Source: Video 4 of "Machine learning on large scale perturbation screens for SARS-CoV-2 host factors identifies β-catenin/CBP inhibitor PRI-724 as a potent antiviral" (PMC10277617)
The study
The authors use machine learning on published screens to predict host factors used by SARS-CoV-2, then test PRI-724, a small molecule that disrupts the β-catenin/CBP interaction, in infected cultured human cells.

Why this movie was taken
It is one of six time-lapse movies of A549-AT cells (human lung adenocarcinoma line expressing ACE2 and TMPRSS2) given PRI-724 at 3 µM or 1 µM, or DMSO as control, just before infection with SARS-CoV-2 (B.1.617.2) or SARS-CoV-1 (Frankfurt-1) at MOI 0.1. The movie has no descriptive caption; it is most likely SARS-CoV-1 with 3 µM PRI-724, but virus and dose are inferred, not printed in the frames shown. Label-free brightfield, single panel, no fluorescent marker. Images were taken hourly for 48 h in a plate reader at 37°C and 5% CO2; the last frame is labelled 48 hpi (hours post infection). No scale bar is visible in the frames shown.

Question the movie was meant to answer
Does the appearance or coverage of the cell layer change over 48 h after infection under this treatment, and if so, when and how?

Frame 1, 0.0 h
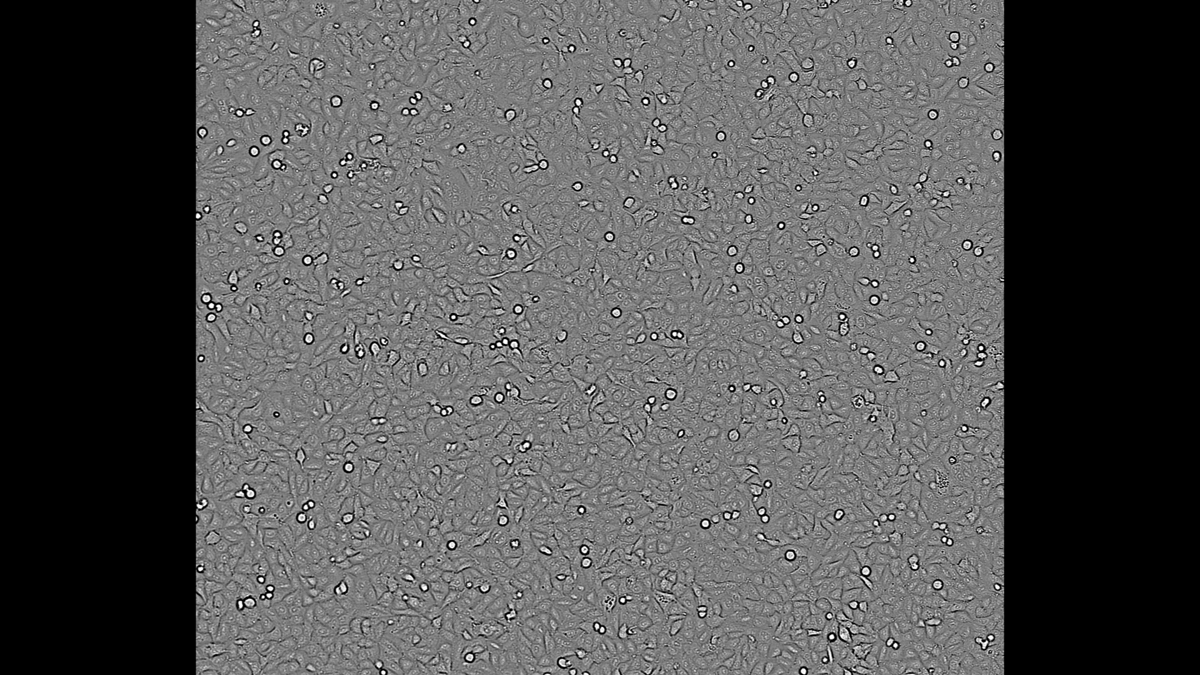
A549-AT cells are lung adenocarcinoma cells of alveolar type II-like origin, engineered to carry ACE2, the receptor for the SARS-coronavirus spike, and TMPRSS2, the surface protease that cleaves spike so the virus can fuse at the plasma membrane. In permissive cells, a productive cycle is known to release new virus within roughly a day; at MOI 0.1 only about one cell in ten is infected at first, so widespread damage would require spread to neighbours. PRI-724 stops β-catenin from recruiting the coactivator CBP, shifting Wnt-dependent transcription, and could alter both viral replication and the cells' own proliferation. The movie tests whether the layer survives this combination.

At the start the layer is nearly confluent and looks healthy: flat polygonal and spindle-shaped cells spread against one another, many with a visible nucleus and nucleoli, and no large bare areas. Scattered rounded, refractile cells are probably a mix of mitotic cells, some in pairs that suggest recent division, and loosely attached or dying ones; brightfield alone cannot separate these. A few shrunken, granular cells look like background death. Infection has only just begun, so these are unlikely to be viral damage and serve as the baseline.

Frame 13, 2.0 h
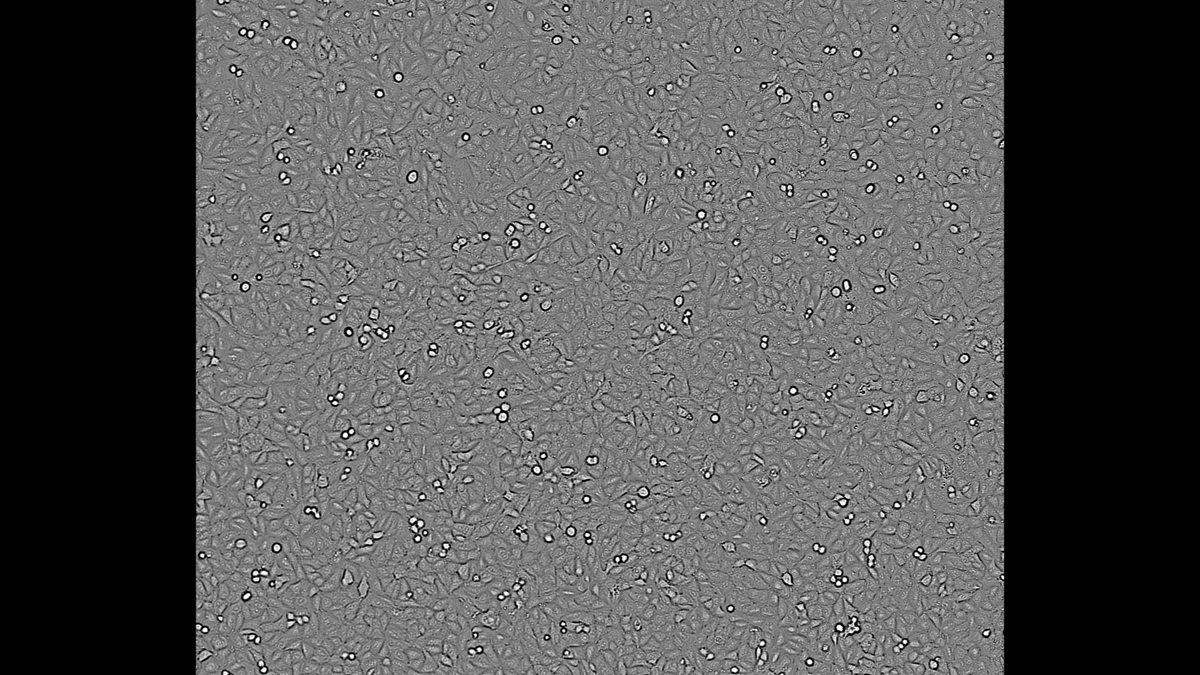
The layer is still dividing and holding together, with no visible viral damage yet. The flat cells remain spread edge to edge with no new gaps, while the set of rounded cells turns over from hour to hour. In places a large sphere appears to be replaced an hour later by two smaller, touching cells, and such doublets are now common. That fits mitotic rounding, cytokinesis and respreading of the daughters, and it strengthens the earlier reading that many round cells are mitotic. With hourly images, some matches could instead be loose cells that drifted into place. Scattered granular or blebbed cells remain, without clear expansion into their neighbours.

At 2 h, virus in the first infected cells would typically be at entry and early RNA synthesis, which brightfield cannot show. Division so soon after PRI-724 says little about its effect on growth, because these cells probably committed to mitosis before transcriptional changes could take hold.

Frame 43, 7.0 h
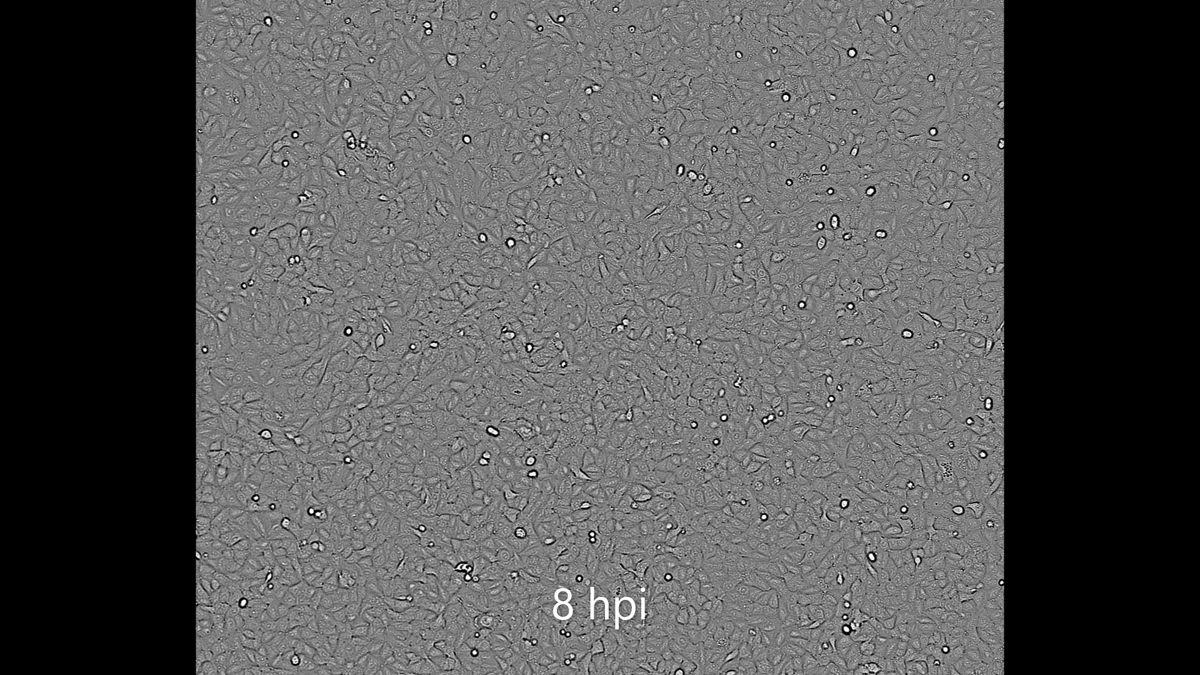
The layer has settled into a flatter, more continuous sheet by the printed 8 hpi. Rounded cells fall to less than half, from about 350 to 150 across the field, mostly within the first two hours of this interval, and no bare areas opened where they had been. This suggests that many completed division and respread without being replaced, although loose cells could also have drifted away. New doublets still appear and some vanish by the next images, so division probably continues at a lower rate. Two companion movies that look like drug-free controls show no such fall: short-lived rounded cells stay as common or increase up to 7 h. PRI-724 therefore probably slows entry into mitosis within hours, as it arrests hepatocellular carcinoma cells in G0/G1 [PMC12609419], although the companion movies carry no printed condition.

Not every doublet is a dividing cell. One compact pair and a nearby granular sphere persist for hours without respreading, more like dying, arrested or loosely attached cells.

Coronavirus-infected cells can begin releasing progeny around now, but I see no spreading foci of rounding, fusion or detachment. That does not show that replication is blocked.

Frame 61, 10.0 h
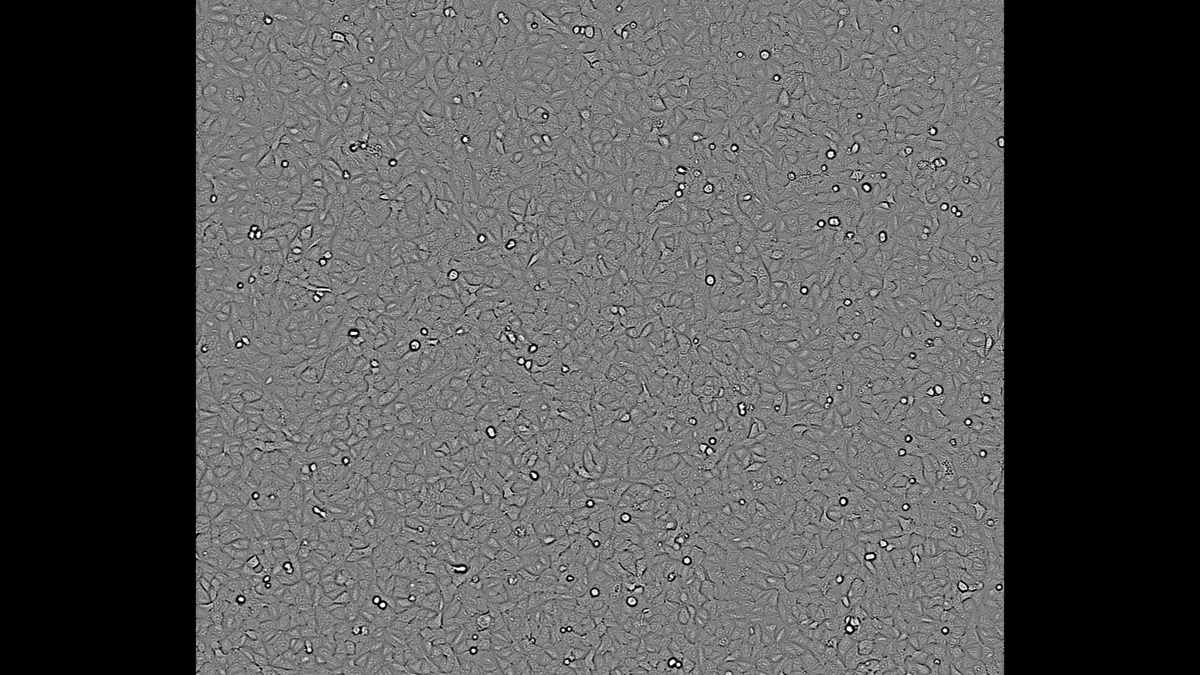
The layer is still renewing itself and shows no sign of spreading viral damage. Several cells run through an apparently complete division: one flat cell rounds up, becomes a touching pair within an hour, and the daughters have flattened back by the next. A second divides beside a bright, compact round body that stays put throughout. Other flat cells have newly rounded by 10 h, probably entering mitosis. PRI-724 has therefore not imposed a complete division block by now, though without the DMSO control a slower rate cannot be excluded.

Rounding can also end in death. One large sphere collapses within an hour into a granular, blebbed remnant that persists, which fits apoptosis, perhaps after a failed mitosis. Its neighbours stay spread and the sheet stays closed around it, so this looks like an isolated loss rather than an infection focus. Infection or drug toxicity in that cell remains possible, and silent viral replication elsewhere cannot be seen here.

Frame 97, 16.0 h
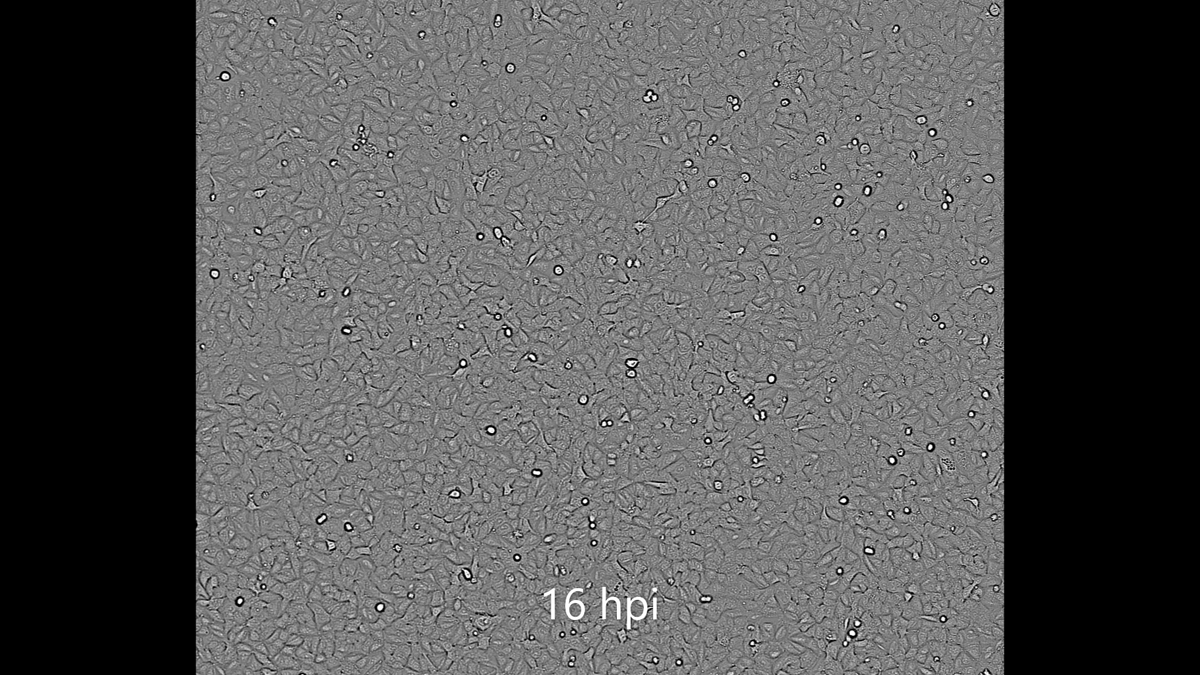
The layer is at its quietest, dividing and losing single cells at a low rate, and no infection focus has emerged by the printed 16 hpi. Rounded cells stay near 150–170 across the field, about half the starting number. One cell that had rounded into a large sphere at 15 h is a touching pair by 16 h, and another pair appears around 14 h and is no longer visible an hour later, probably because the daughters respread. Division therefore continues well after PRI-724 has had time to alter transcription.

Death is just as visible. From 13 h, several spread cells at separate sites break into a starburst of blebs, and two of them are compact round bodies an hour later, which fits apoptosis. Several older compact bodies hold their places for all six hours. Mitosis in such cells usually lasts about an hour, so these are more likely dead, loosely attached or arrested cells. Granular remnants also persist, while neighbouring cells stay spread and close around them.

Virus from the first infected cells could by now have reached neighbours, yet there is no spreading rounding, fusion or detachment. Slow or restricted replication would fit, but so would infection whose damage has not yet become visible.

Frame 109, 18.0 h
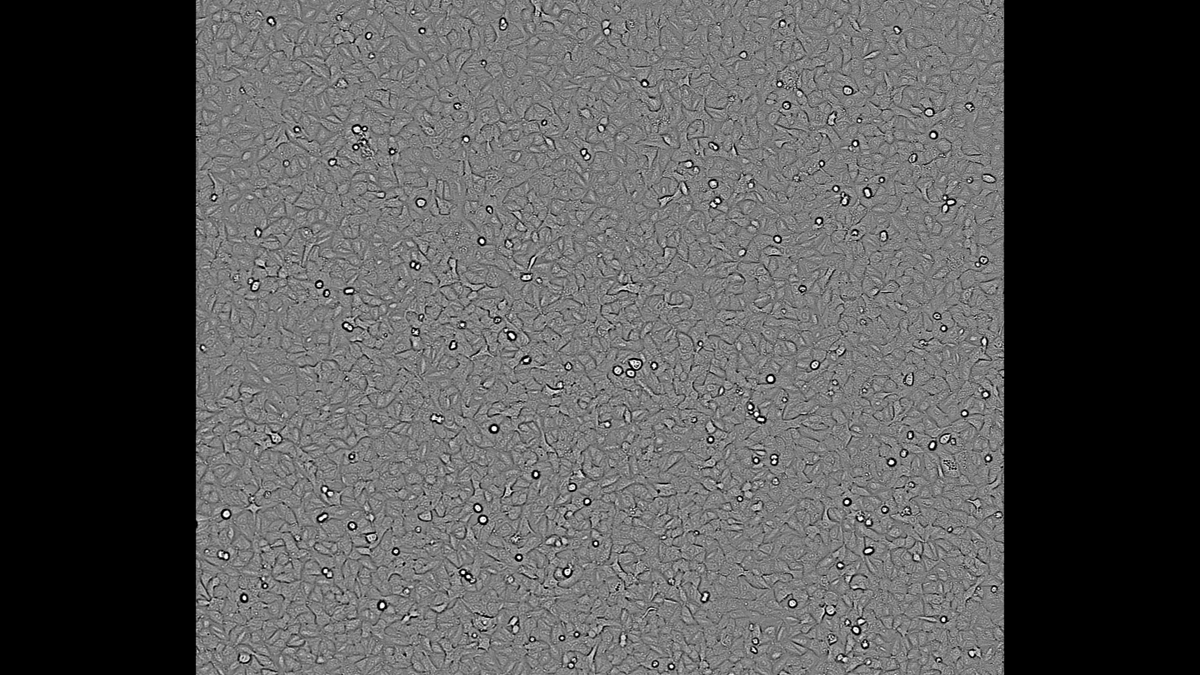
The layer keeps turning over one cell at a time and remains closed, with no spreading viral damage. One rounded cell at 16 h has begun flattening by 17 h and rejoins the sheet by 18 h. Elsewhere, a large sphere appears at 17 h and is gone an hour later, with a partly raised cell near its position, consistent with a quick mitosis and respreading. A neighbouring pair of new spheres at 18 h may be cells entering or leaving division.

Other cells die or fail to recover. Two cells at nearby sites break into blebs at 17 h and are compact an hour later, which fits apoptosis. One tight doublet turns between images but stays rounded throughout, longer than daughters usually take to respread, so it is probably loosely attached, dying or arrested. Two more round cells gather by 18 h beside a persistent refractile pair, one of which was a blebbing cell at 15 h. This is a place to watch for local damage, but the cells around it remain spread, and drifting cells or nearby division would explain it equally well. Silent replication remains possible.

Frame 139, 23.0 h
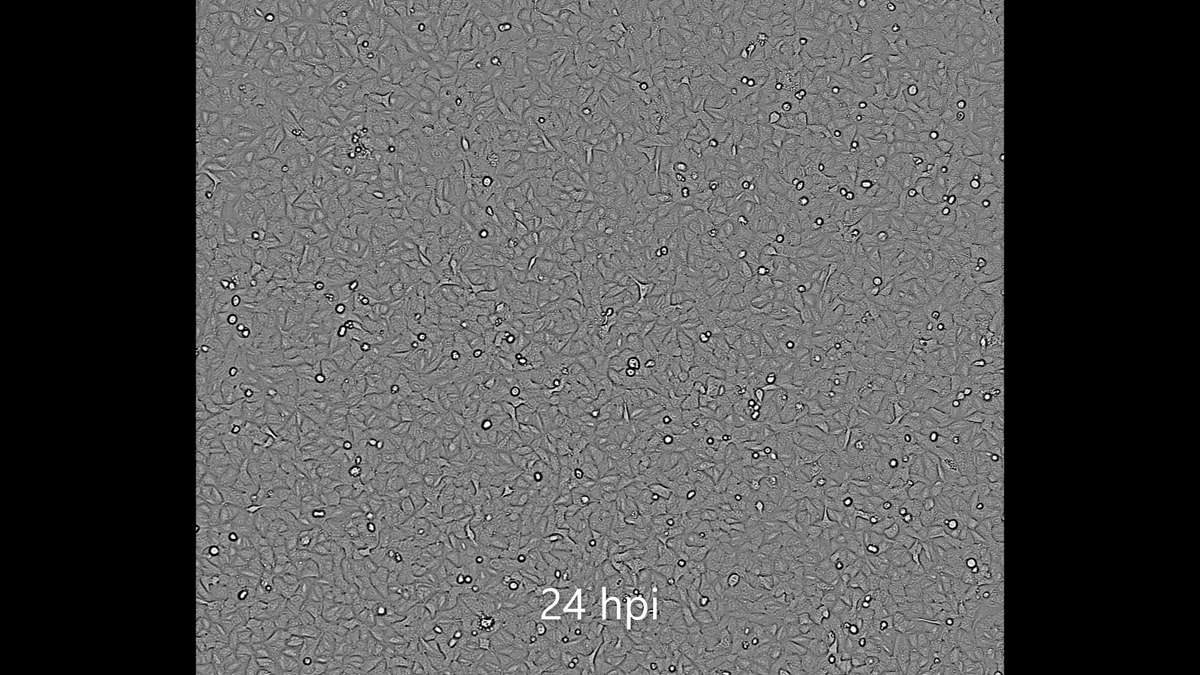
The layer stays closed at the printed 24 hpi through continued division and scattered single-cell deaths, but rounded bodies are starting to build up. Their number across the field rises from about 190 to 225 over these five hours, against roughly 150 at the low point between 7 and 15 h. The two neighbouring spheres flagged at 18 h have already dulled by 19 h and can no longer be picked out soon after, which fits daughters respreading after mitosis.

Death is easier to follow now. One ragged, blebbed cell draws in over about three hours to a compact round body, while a formerly spread cell elsewhere becomes a rosette of blebs by 23 h. Both suggest apoptosis, and the first supports the view that some long-lived round bodies are dead remnants. Such remnants may accumulate because nothing clears them, so they overstate the current death rate.

The existing clusters of round cells have not widened, and the cells beside the dying ones remain spread. By the same printed time, two companion wells that look like drug-free controls already show broad fused and retracting areas. The intact sheet here therefore suggests limited cytopathic spread, although virus yield remains unseen.

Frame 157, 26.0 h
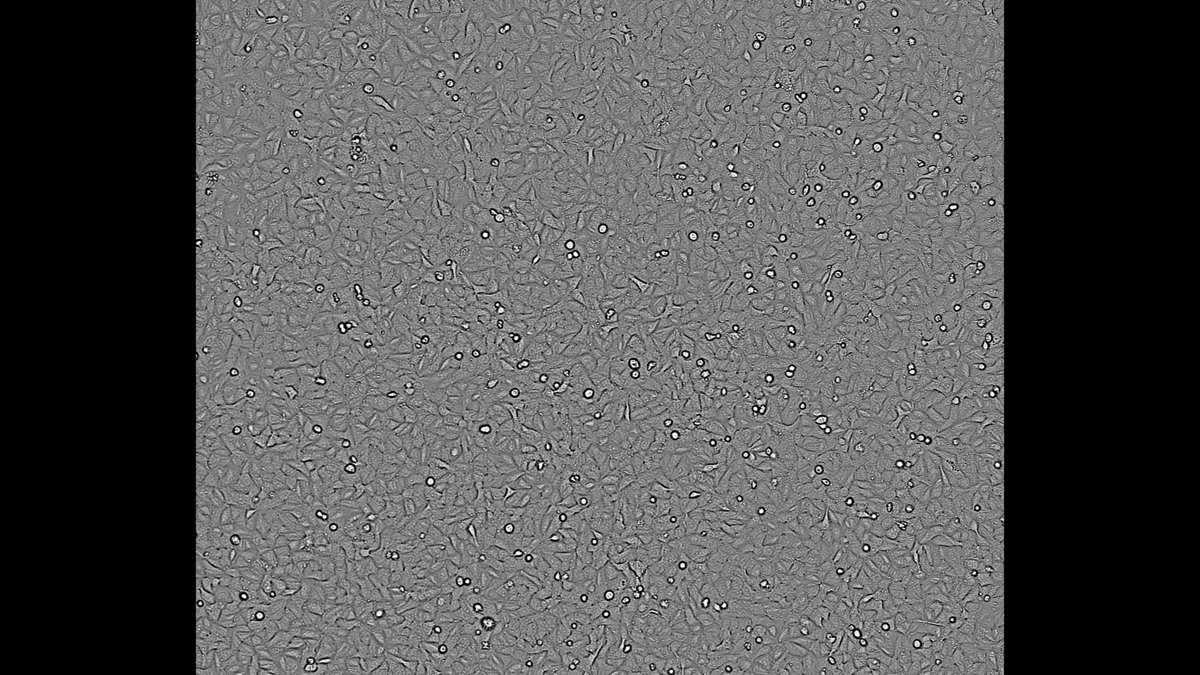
The layer keeps dividing while individual deaths become more conspicuous and their remnants accumulate. Rounded bodies rise by about a fifth across the field, from some 225 to 275, most of them small and stationary, and the sheet still shows no wide bare area. A group of about six rounded cells at one edge of the field, including two touching pairs, shrinks to about one by 26 h. No gap is left there, so most probably respread after division.

Dying cells now show their course more clearly. One spread cell is blebbed at 24 h, compact by 25 h and a smooth round body at 26 h, whereas the rosette seen at 23 h takes all three hours to draw into a sphere. Both fit apoptosis running at different speeds.

Beside that rosette, a second cell is ragged at 25 h and rounded at 26 h, and a small blebbed body sits close by. This could be an early infection focus or neighbours dying by chance. Nearby angular cells and round bodies deserve watching too, but the printed label hid part of that area until now, so their onset is uncertain.

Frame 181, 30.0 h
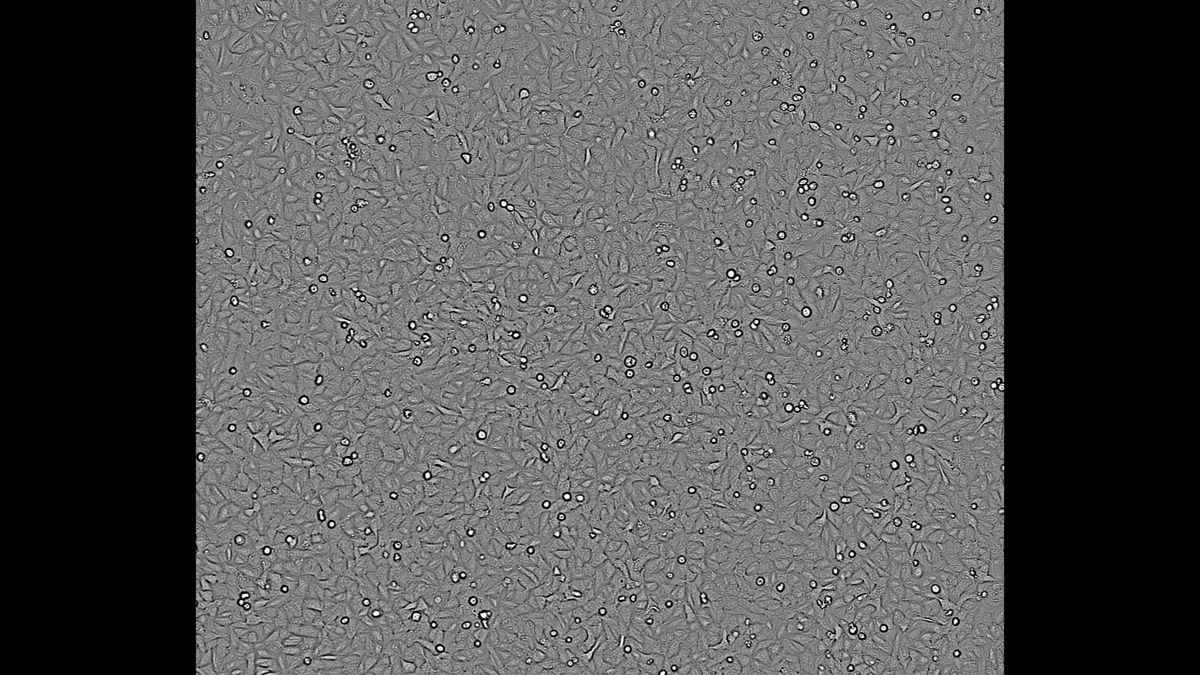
The layer still divides and loses scattered cells, but round bodies now collect faster than they disappear: about 275 across the field at 26 h become about 360 by 30 h, dispersed rather than focal. The possible focus flagged at 26 h has not spread. There, the large blebbed sphere condenses into a tight group of irregular bodies by 30 h, while the nearby angular, branched cells are no longer evident and the sheet around them stays spread. This weakens the infection-focus reading, although a few round bodies remain close by.

Cells still complete mitosis: one sphere at 28 h is a touching pair by 29 h and has apparently respread by 30 h. Death can be as quick. Two cells at separate sites, spread when last imaged, break into blebs at 28 and 29 h, and each is compact in the next image, which fits apoptosis.

A fresh cluster of round cells near one edge at 30 h is mainly division: two cells seen rounding at 29 h, beside two small older remnants, are now two touching pairs. With no bare area opening, the losses have not outrun the sheet, but their viral, drug-related or background origin cannot be separated here.

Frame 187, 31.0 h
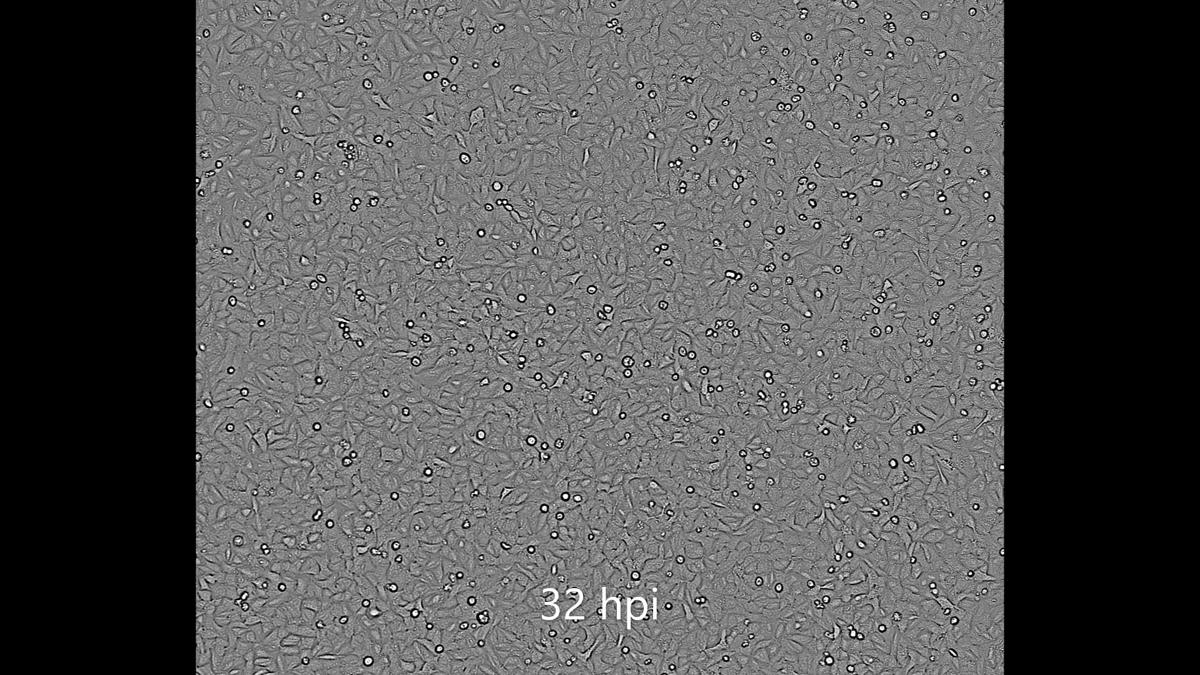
The layer still shows mitosis and scattered death side by side at the printed 32 hpi, and it stays closed. Cells at separate sites that were flat or only partly raised an hour ago are now large smooth spheres, most likely entering mitosis, so cells are still rounding more than a day into the treatment.

Death runs alongside. A spread cell becomes ragged and blebbed within the hour, a bright raised cell beside a round body breaks up, and an irregular bright cell draws in to a lobed sphere. Near the middle of the field, one round cell turns lobed beside another ragged cell, while a smooth new sphere rises next to them. That mix could be an early focus, but flat neighbours still adjoin it.

The two touching pairs seen near one edge at 30 h are gone without leaving a gap, and only the two small remnants beside them stay put. That fits daughters respreading together after two neighbouring divisions, and it removes the local-damage reading there. Virus production remains unseen.

